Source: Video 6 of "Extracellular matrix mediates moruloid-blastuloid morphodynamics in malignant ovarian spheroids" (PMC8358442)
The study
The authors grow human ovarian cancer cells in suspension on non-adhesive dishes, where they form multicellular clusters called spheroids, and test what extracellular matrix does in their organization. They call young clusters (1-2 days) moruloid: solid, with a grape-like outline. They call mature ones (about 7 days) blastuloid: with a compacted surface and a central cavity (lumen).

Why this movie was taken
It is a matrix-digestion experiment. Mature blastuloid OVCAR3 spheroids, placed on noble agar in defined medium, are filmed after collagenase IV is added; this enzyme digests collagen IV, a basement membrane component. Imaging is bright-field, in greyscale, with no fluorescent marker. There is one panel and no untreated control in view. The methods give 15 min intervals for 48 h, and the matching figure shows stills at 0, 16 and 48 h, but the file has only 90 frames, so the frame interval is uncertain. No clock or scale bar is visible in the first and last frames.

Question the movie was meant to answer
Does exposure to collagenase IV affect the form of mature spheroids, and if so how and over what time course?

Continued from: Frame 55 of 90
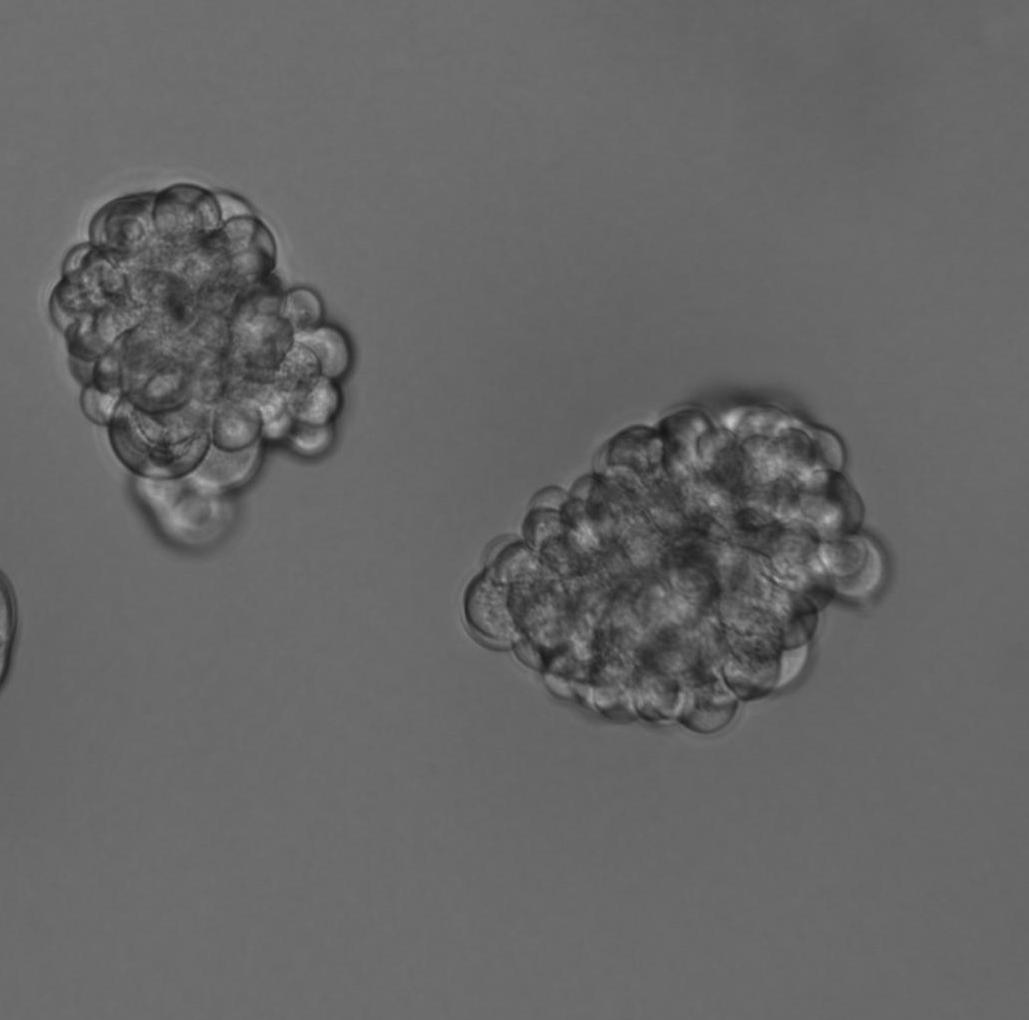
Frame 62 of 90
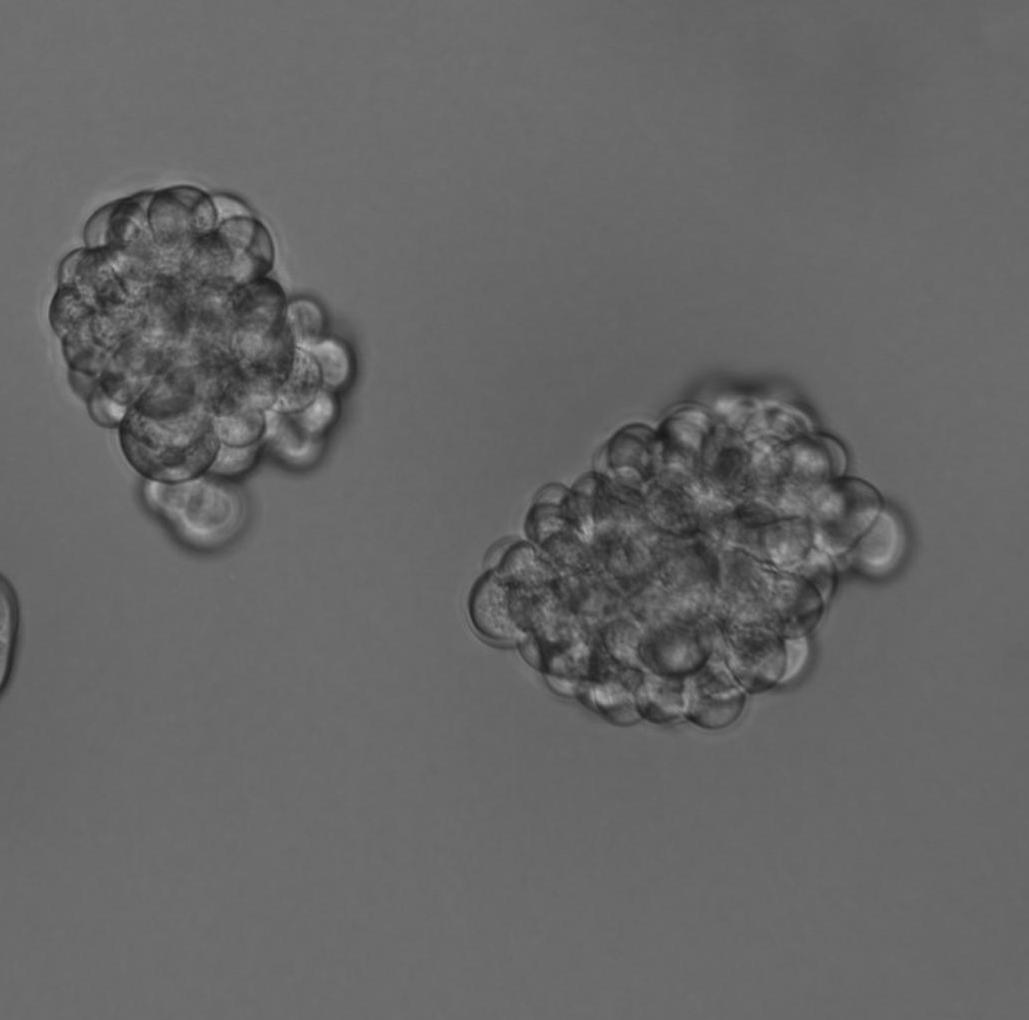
Both clusters now hold a nearly steady overall size while their cells keep rounding up one by one, so no new fill-and-collapse cycle is evident. In the larger spheroid, a flattened far-wall cell bulges early in the interval, then becomes a broad round lobe. It stays beside the outer cell, which is carried slightly farther out but remains attached. Because only this region moves outward, local rounding or rearrangement explains it better than general refilling. A dark-rimmed sphere gradually becomes distinct inside the lower wall, either a rounded cell or a small cavity coming into focus.

In the smaller spheroid, the large lower-wall cell becomes more nearly spherical, while the oval body above it fades, so that body was probably a focus effect.

Rounding without deflation weakens recoil as the sole cause and fits lost basal restraint after collagenase, still without a control. With no clear lumen in either, these clusters may no longer build much pressure, yet adhesion prevents dispersal.

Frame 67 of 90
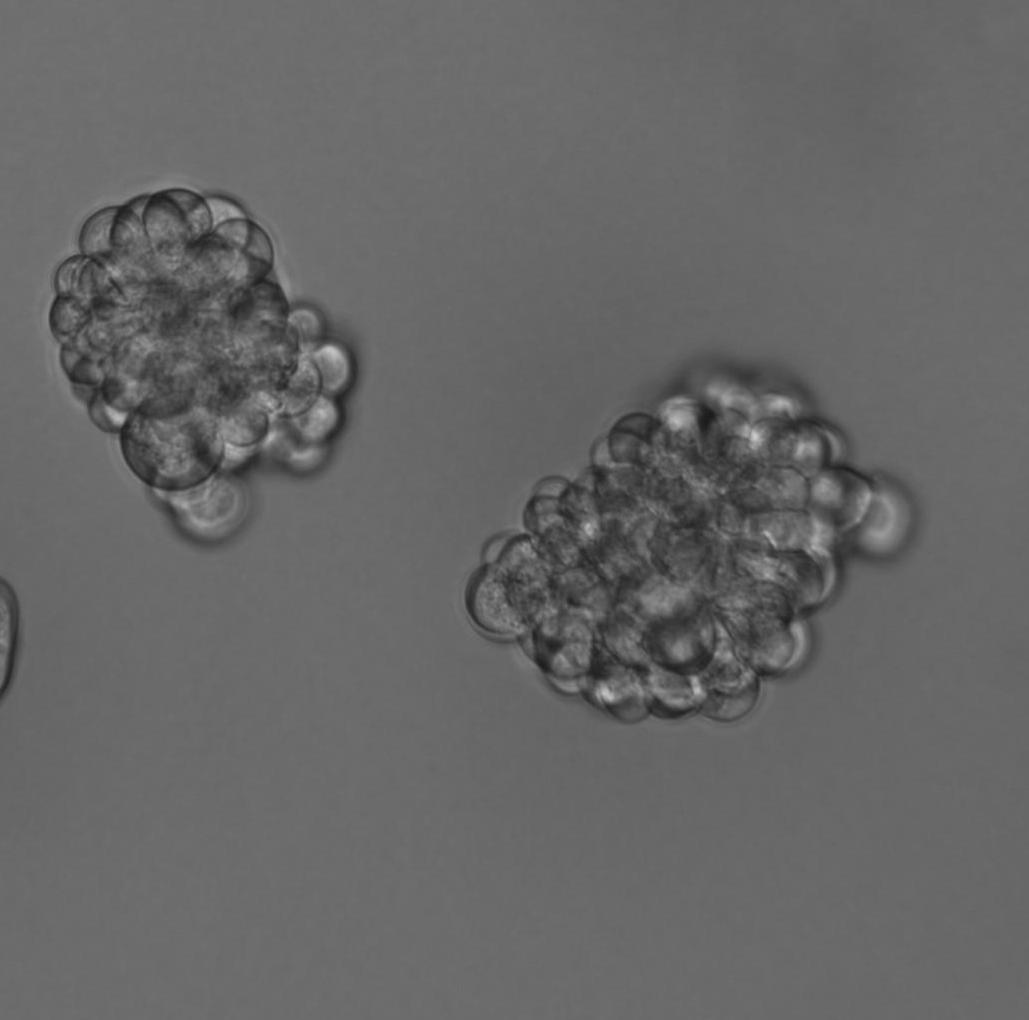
Both clusters continue the slow shift from sealed shell toward a grape-like aggregate, with no sudden collapse or refill and almost no change in overall size. In the smaller spheroid, the upper cells separate into petal-like lobes with deeper notches between them, and the large lower-wall cell bulges slightly further. In the larger one, clefts deepen along the upper wall and borders between neighbouring far-wall cells become clearer. Continued rounding without deflation again fits cortical tension acting on cells freed from basal restraint, probably through collagen IV loss, while cell–cell adhesion keeps them together.

Inside the larger cluster's lower wall, the dark-rimmed sphere persists and gains contrast as a pale patch gradually appears beside it. The patch could be a small residual fluid space, but the outer far-wall cell blurs over the same period, so a focus or height change may contribute and refilling is not established. That outer cell remains attached, and neither cluster sheds cells.

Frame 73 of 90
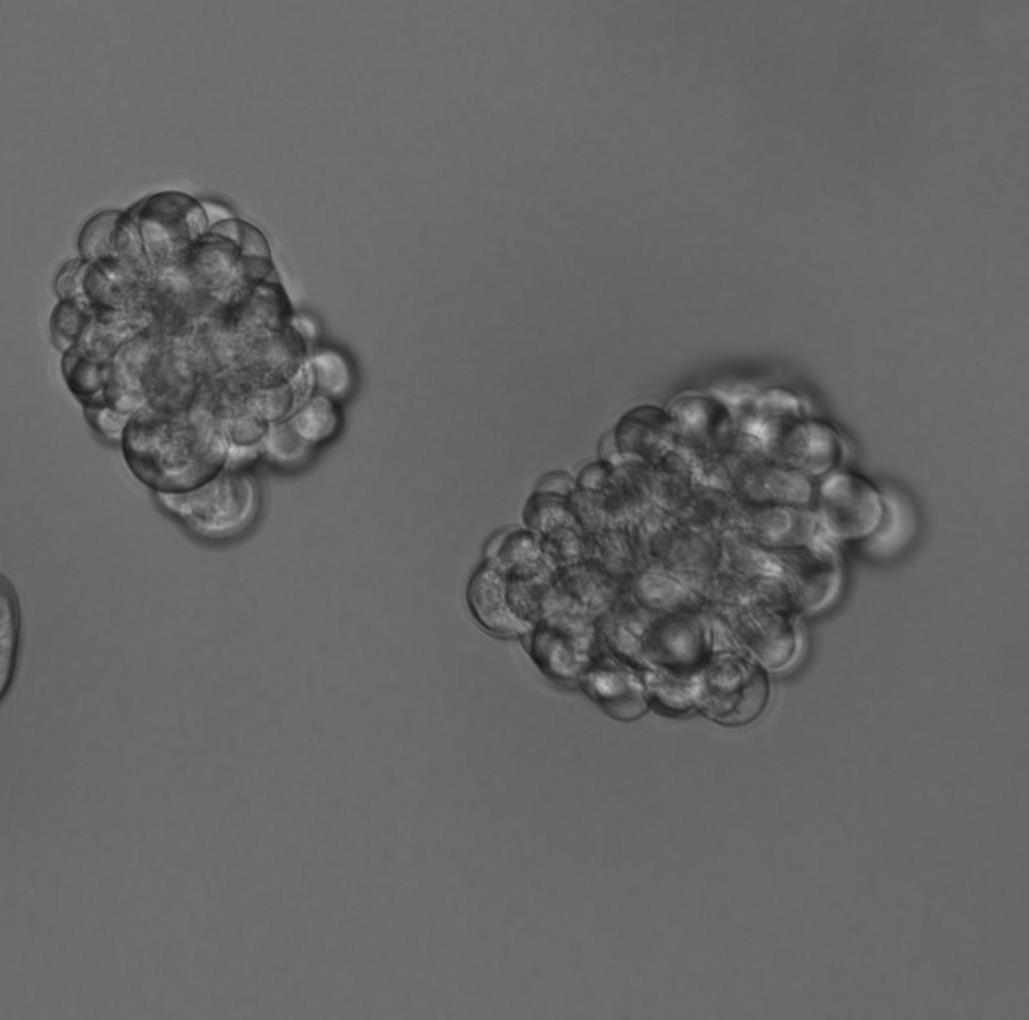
The cells keep rounding one by one in both clusters while overall size barely changes, so the slow loosening continues without a new fill-and-collapse cycle. In the larger cluster, the far-wall lobe beside the blurred outer cell gradually becomes a nearly complete sphere, and upper-wall cells also stand out as separate balls. A lower-wall cell bulges progressively outward, its clear, smooth edge enclosing granular, irregular contents. It may be swelling or forming a broad bleb where the cortex yields, although overlapping cells could look similar.

The pale patch inside the larger cluster dims and shrinks rather than expanding, which weakens the idea that fluid was reaccumulating there. In the smaller cluster, upper cells become more distinct and the large lower-wall cell remains broadly rounded; part of this sharpening may reflect focus. Lost basal restraint after collagenase remains a plausible cause, but declining cell health could also cause rounding and swelling. No cells detach, so adhesion still holds.

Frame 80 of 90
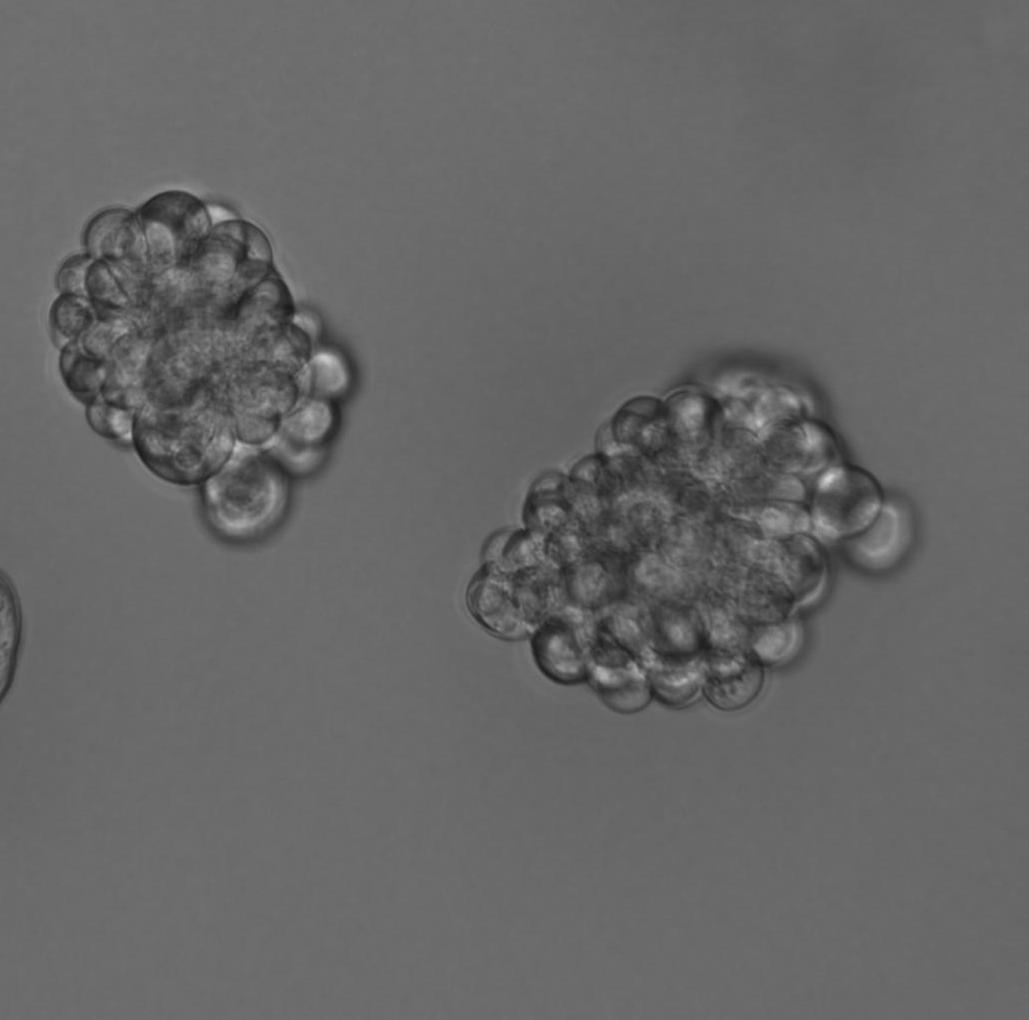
Adhesion still holds both grape-like clusters together while cells at their edges rearrange. The small cluster that has clung to the smaller spheroid since the start, once two-lobed, changes from a dome tucked beneath the large lower-wall cell into a nearly complete sphere, and shifts sideways until only a narrow apparent contact remains. Its cells probably pull together under cortical tension and mutual adhesion, or one lobe has moved behind the other, as its contact with the spheroid shrinks. Collagen IV loss could favour the weaker contact, although declining cell health could too.

In the larger cluster, the clear-edged lower-wall cell does not go on swelling: its granular contents spread toward the edge, then its outer bulge draws back. This weakens my earlier suggestion of progressive swelling and fits a bleb retracting as the actomyosin cortex rebuilds beneath it, though overlap remains possible. The adjacent far wall also draws in slightly, while its elongated cells extend inward toward a diffuse granular core. No clear lumen returns, so the grape-like form persists without renewed inflation.

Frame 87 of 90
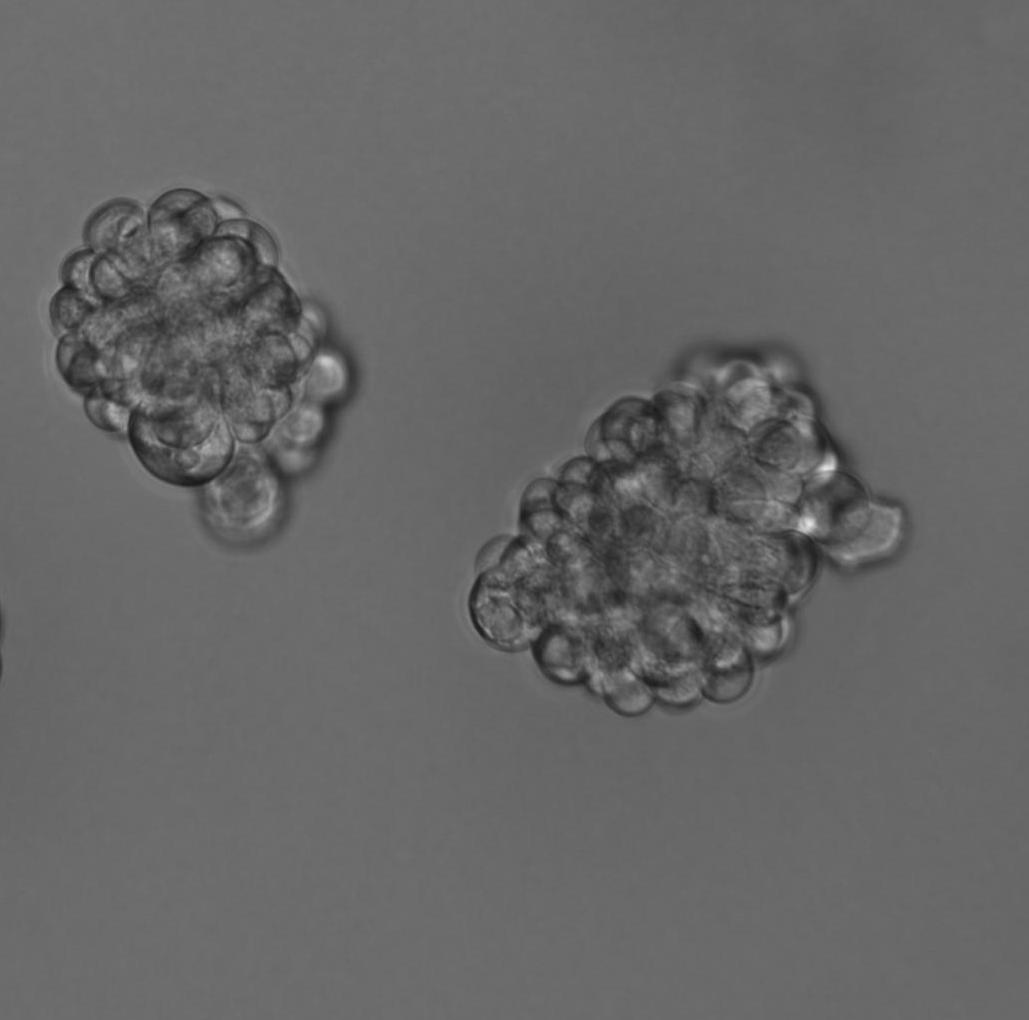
One outlying cell departs from the general rounding: the larger cluster's outer far-wall cell changes from a smooth sphere into an angular body with corners, gradually at first and most clearly in the later frames. Cortical tension alone would keep it round, so it is probably extending protrusions or gripping something, perhaps its neighbour or the agar, though a shrinking, unhealthy cell could also turn angular; sharper focus only partly explains the corners. The adjacent sphere tucks back toward the wall, and the edge above it straightens, as if cells there were pulling together. Cell–cell contact can therefore still rearrange and tighten locally, without restoring the smooth shell.

In the smaller cluster, the large lower-wall cell gains a clear, smooth outer cap as its granular contents sit farther inward, which fits a broad bleb, although overlap is possible. The rounded small cluster beneath stays attached. Neither spheroid reopens a clear lumen or changes much in size.

The third spheroid, whose edge had returned and held steady after its earlier withdrawal, withdraws again within one frame step. Its edge, now notched into two lobes, returns partway over two frames and then retreats. A second collapse with a brief refill would fit, so this one may have gone on building pressure after its neighbours stopped, though only a sliver is visible and drift is possible.

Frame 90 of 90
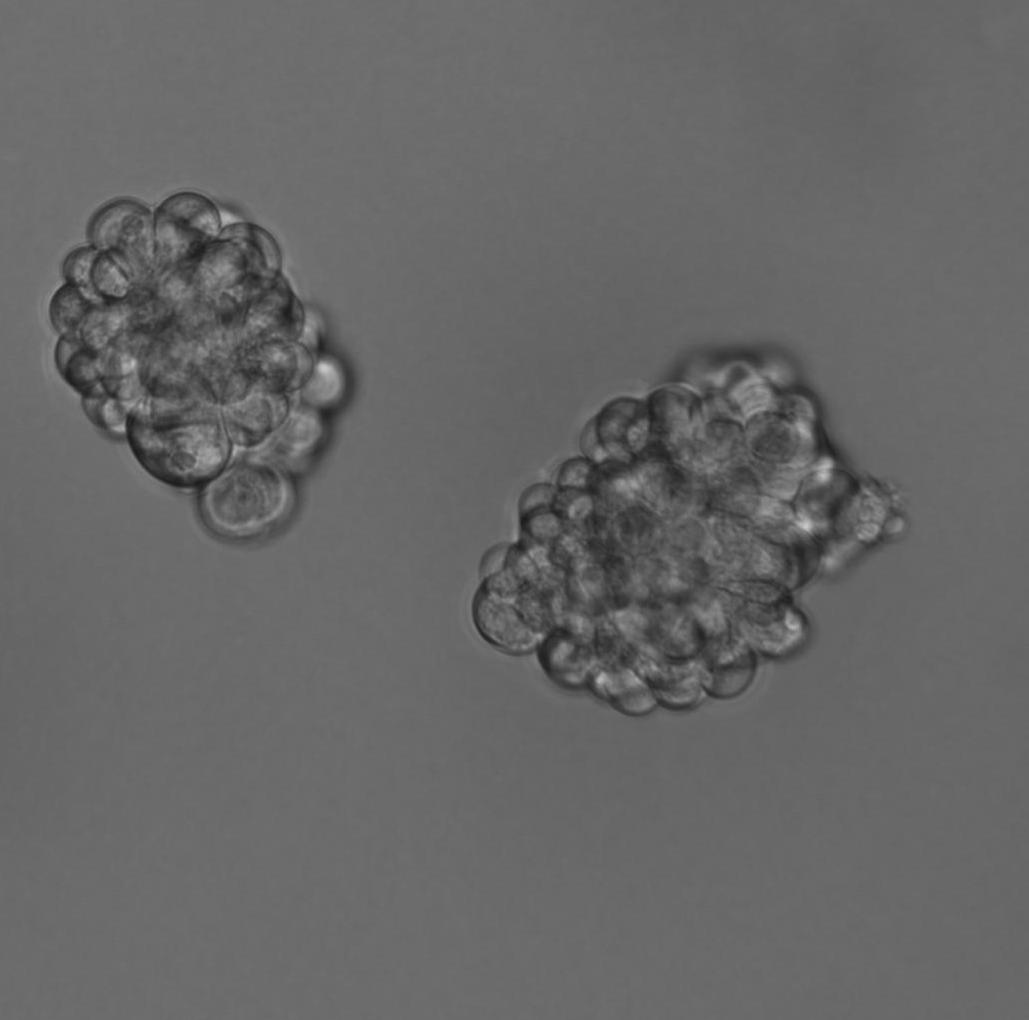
The larger cluster's outer far-wall cell now breaks up, most likely by apoptosis. Its angular body turns ragged within one frame step, then condenses over the next two into a knot of small vesicle-like blebs beside a thin remnant, still attached to its neighbour. Apoptotic actomyosin contraction typically produces such blebs, though violent non-lethal blebbing is possible. My earlier reading of its corners as protrusion or grip therefore looks wrong; shrinkage before death fits better.

Below it, a lower far-wall cell that was already rounded loses its bright, smooth outline in one step, then bulges out with an irregular edge in the next. That could be blebbing, rearrangement or a second cell in trouble. In the smaller cluster, the large lower-wall cell's granular contents spread back toward its clear cap, consistent with a retracting bleb, while the attached small cluster sharpens, partly through focus. The third spheroid's edge leaves view.

Over the movie, both smooth shells lost their lumens through repeated collapses, then became grape-like yet cohesive. Untreated OVCAR3 blastuloids also collapse but refill (PMC12590526), so the telling change here is that refilling fails and the surface stays lobed. Collagen IV loss is a plausible cause; without a control in view, declining health may contribute.

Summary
Each mature OVCAR3 spheroid begins as a sealed epithelial shell. Its cells are probably stretched flat by lumen fluid and restrained by cell–cell adhesion, cortical tension and a basal collagen IV coat, none of which is labelled here. Both shells inflate slowly over frames 1–20, by about 12–13% in outline area. The smaller one loosens while it does so: a mound cell rounds up by frame 8 and the mound is scalloped by frame 14. It loses about 10% of its outline in one step at frame 21, regains its former size by about frame 34, then collapses at frames 41 and 43. The larger shell stays smooth until about frame 29, despite single-step losses of 4–5% at frames 21 and 24. It collapses at frame 31 (about 16% of its outline) and again at frame 38. Small, partial refills fail between frames 38 and 51. Both then remain solid-looking, grape-like clusters whose cells keep rounding at nearly constant size, and one outer cell fragments by frame 90. A third spheroid, only partly in view, appears to fill slowly, collapse at frame 44, refill, and collapse again at frame 83. If the movie spans 48 h, frames 14, 31, 43 and 55 fall near 7, 16, 22 and 29 h; at 15 min per frame, roughly half that.

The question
Partly answered. During exposure to collagenase IV, both fully visible spheroids lose their smooth surface and clear lumen and come to resemble moruloid clusters without dispersing. Frames 1, 25, 41, 62 and 90 show this best. Collapse itself is not specific to the enzyme: in a companion movie of OVCAR3 blastuloids filmed for lumen fluctuations, and in later work without collagenase (PMC12590526), lumens collapse sharply, cells become lobed or columnar, and the lumen reopens. What differs here is that no clear lumen returns after about frame 49, and that the mound scallops while the shell is still inflating (frames 8–20), which recoil cannot explain. Later work supports the outcome: most OVCAR3 blastuloids (75–90%) lose their cavity with collagenase (PMC11949850), and a companion washout movie shows a treated cluster reopening a lumen and compacting, which argues against irreversible damage. Within this movie there is no untreated spheroid, collagen IV is not seen, only two spheroids are fully in view, and the frame interval is uncertain, so causation and exact timing remain unproven.

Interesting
1. The shells collapse within single frame steps, refill, and collapse again. The largest collapses fall at different times in different spheroids, which suggests local leaks; but at frames 21 and 41 both shells shrink in the same step, so a shared disturbance or recording gap is possible there. Untreated lumens lose trapped fluorescein as they collapse (PMC12590526), which supports fluid loss but does not separate leakage from contraction; faster imaging with myosin or ion-transport inhibitors would. Treated and untreated spheroids filmed side by side would show whether collagenase makes collapse commoner or only blocks recovery.

2. The thick mound of the smaller shell loosens while its thin wall stays smooth and can restretch (frames 14–41). Lumen tension may mask lost matrix restraint, or the coat may differ regionally; I am moderately sure of the pattern, not the cause. Collagen IV staining over time, and puncturing lumens without enzyme, would test this.

3. The clusters stay cohesive to the end, but cohesion need not mean unchanged junctions: after collagenase, E-cadherin in blastuloids becomes weaker and more diffuse at cell borders (PMC11949850). Weaker junctions could explain why fluid is no longer held, and live E-cadherin imaging during digestion would test it. One outer cell turns angular and fragments (frames 87–90), probably by apoptosis; a caspase reporter with heat-inactivated enzyme would show whether death depends on matrix loss.

